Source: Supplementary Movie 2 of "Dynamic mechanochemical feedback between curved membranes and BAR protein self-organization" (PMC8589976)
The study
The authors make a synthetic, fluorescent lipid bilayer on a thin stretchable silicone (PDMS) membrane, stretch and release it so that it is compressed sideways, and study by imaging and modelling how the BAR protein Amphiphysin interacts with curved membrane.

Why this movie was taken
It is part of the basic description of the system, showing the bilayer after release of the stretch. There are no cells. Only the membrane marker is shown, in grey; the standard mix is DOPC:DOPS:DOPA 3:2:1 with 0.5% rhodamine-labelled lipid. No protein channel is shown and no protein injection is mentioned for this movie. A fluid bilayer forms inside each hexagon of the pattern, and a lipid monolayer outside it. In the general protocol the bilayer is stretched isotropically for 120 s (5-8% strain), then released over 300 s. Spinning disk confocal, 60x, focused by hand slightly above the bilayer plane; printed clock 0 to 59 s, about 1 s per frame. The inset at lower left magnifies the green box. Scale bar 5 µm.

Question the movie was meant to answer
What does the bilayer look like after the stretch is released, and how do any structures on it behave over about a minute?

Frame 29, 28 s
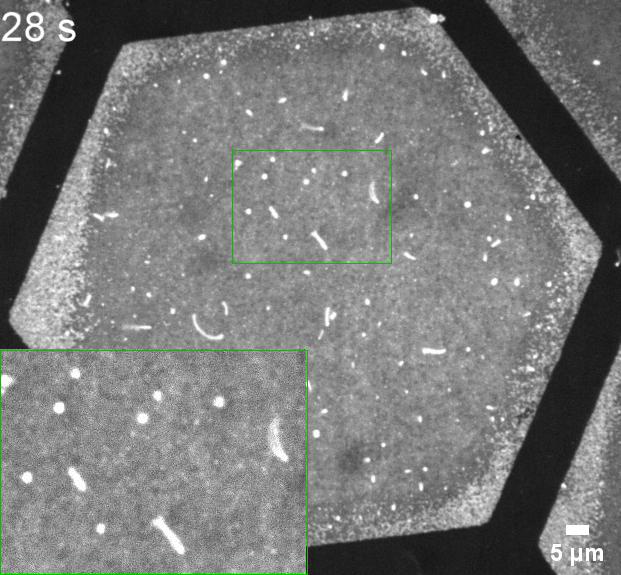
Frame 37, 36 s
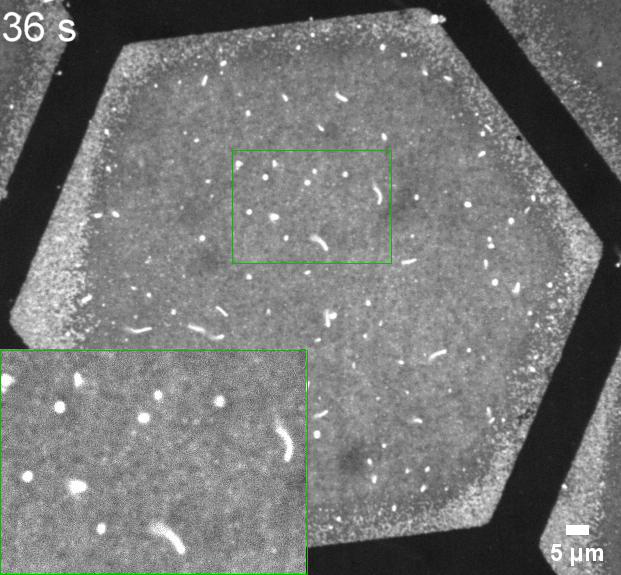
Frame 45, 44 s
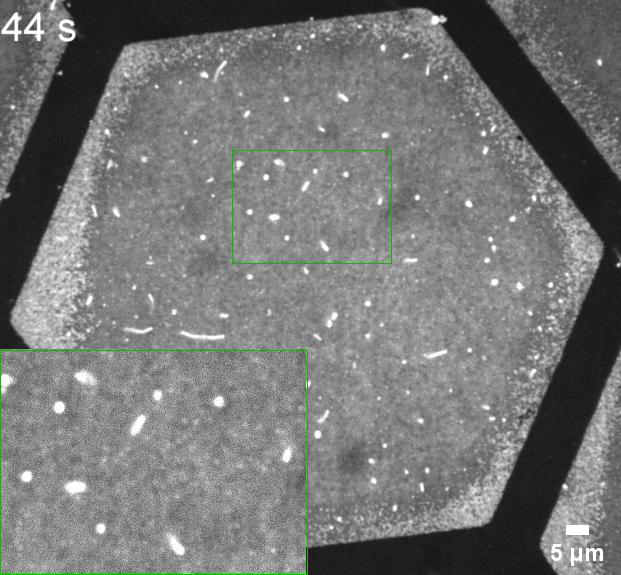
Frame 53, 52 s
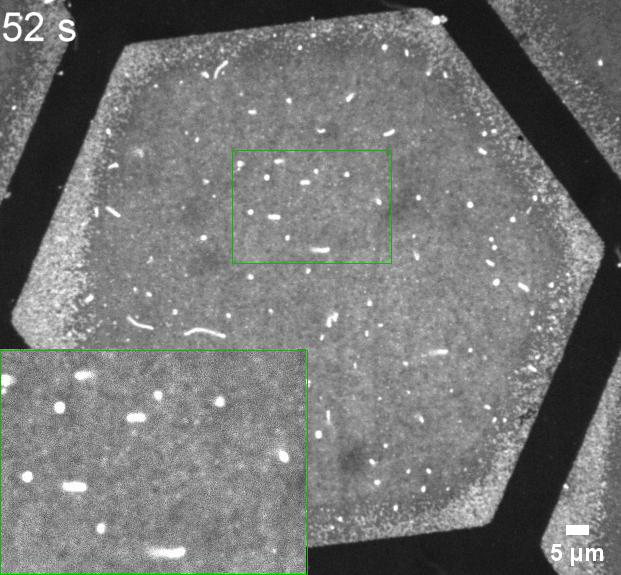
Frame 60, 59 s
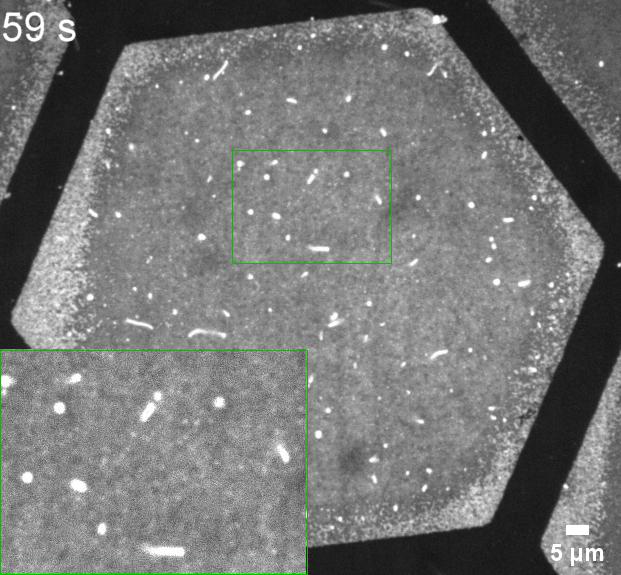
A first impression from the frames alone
Long tubes shorten one by one in abrupt, lasting steps. Seen: the once-hooked tube goes from about 6 µm at 28-30 s to a spot at its root by 32 s and stays short for the remaining 27 s. The longest inset tube recovers fully after its brief losses at 23 and 25 s, but after 42 s remains a stub for about 15 s. Meanwhile the long arc keeps 9-10 µm. Earlier tilt excursions of the same tubes lasted only a second or a few, so staying upright this long seems less likely than real shortening. Inference: relaxation may be a tube-by-tube switch, perhaps local neck opening, water entry or area uptake, instead of a smooth fall in bilayer tension. That would give a small average drift made of rare events.

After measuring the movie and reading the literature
Tubes look shorter, perhaps by tipping upward
Two of eight measured waving lipid tubes look short until the movie ends, but others look short for 3 to 16 seconds and then recover, so tipping out of the imaged slice may explain it and lasting stepwise shrinkage is not shown.

The test that would decide this, depth imaging of whole tubes, was not done by the authors and cannot be run here. What follows concerns visible length in one slice.

After the stretch is released, the squeezed bilayer throws up tubes rooted at one end that wave in the water above. The first reader saw two of them go short and stay short. I find both. The hooked tube falls from about 5 µm at frame 31 to 1.6 µm at frame 33 and stays mostly at 1.4-2.3 µm, with brief returns to 3.4 and 2.7. The longest inset tube is less abrupt: 6.5 µm at frame 33, about 5 at 35-37, about 4 at 38-44, about 2.5 from 45 onward.

The argument for real shortening was that upright spells last only a second or a few. That premise fails. Of eight tubes measured, two stay short to the end, the claimed pair, and three (four at a stricter threshold) go short for 3-12 s (3-16 s) and recover. The clearest, at the top of the inset, is a spot over frames 22-37 and then regains 3.1-3.9 µm. In Movie 5 one long tube is a faint stub for about 10 s and then full length. The hooked tube also blurs and fades from its outer part before it vanishes, and a weak tail shows at frames 48-50.

Three results go against tilt. The claimed short runs, 29 and 16 s, outlast every recovered run. The faint tail is within noise in most other frames. Bud contrast stays steady through the change of image level at frames 25-29, so a refocus is unproven. The hooked stub is no wider than plain buds, which speaks against rounding up, but the other stub is larger and could be either a forming bud or a tilted tube. Clipping rules out a brightness budget.

The paper reports that bare tubes detach at random, or are stable for some minutes and then progressively shorten and widen, at times of generally 10-20 min, and that focus was set by hand slightly above the bilayer. Figures 1-3 show no length trace for bare tubes; Supplementary Fig. 2 was not available.

Seen: two tubes short to the end of this one movie. Untested: whether they lost length, and any mechanism. My judgement: tilt about 65%, ordinary shortening 20%, tip loss 8%, a local switch 5%, display or focus alone 2%. Because tube-by-tube relaxation is already reported, little would be new beyond its speed.

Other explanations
1. Ordinary real shortening or uptake of the two tubes (about 20%). For: longest dwell times of the 8 tubes; paper's no-protein control shortens. Against: paper says stable for minutes, then progressive shortening with widening; the hooked stub is no wider than buds (1.05 µm2 against 0.9-1.3 µm2 for 5 buds), although the longest tube's stub is larger (2.0 µm2), which could be a bud forming or a tilted tube.
2. Loss of the outer part by scission (about 8%). For: tubes detach spontaneously in the paper. Against: no free fragment seen in the montage (not searched systematically); the paper's break is at the neck, here a root remains.
3. A tube-by-tube switch by neck opening, water entry or area uptake (about 5%). For: one 2 s drop. Against: 1 of the 2 tubes slides over about 10 s. The mechanism is wholly untested: no water dye, no unclipped brightness.
4. Display gain or refocus alone (about 2%). For: level jump at f25-29. Against: drops come about 3 s and 17 s after the level settles, bud contrast steady, 2 of 8 tubes look longer afterward.

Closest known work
PMC8589976 (source, opened): nearest. Same system; random tube detachment and slow tube-to-bud shortening, so relaxation at different times for different tubes is already reported. What would be new is only a second-scale lasting step, which is not shown here.
PMC4490354 (opened, passages): stretch release makes membrane reservoirs in cells, resorbed within about 2 min by an active process; same mechanical origin, but cells.
PMC13217610 (abstract only, not opened): tubular networks from supported membranes on glass, set by surface tension and lipid exchange; no stepwise retraction in the abstract.
Staykova and Stone PRL 2013, cited in the review file: not opened.

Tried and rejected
Brightness as a membrane budget: clipped at 255. First tail tests: wrong root or one control bud; redone with 15 blank rings. First inset coordinates: wrong, redone. Static-bud contrast as a focus test: no change, so a refocus is not shown. Field count of objects longer than 3 µm falls from 10-14 to 6-12, but it depends on clipping and threshold, so it is not used for either side. Arc foreshortening as evidence: dropped, threshold dependent. Movie 3 dwell times: 5 s per frame, identity lost.

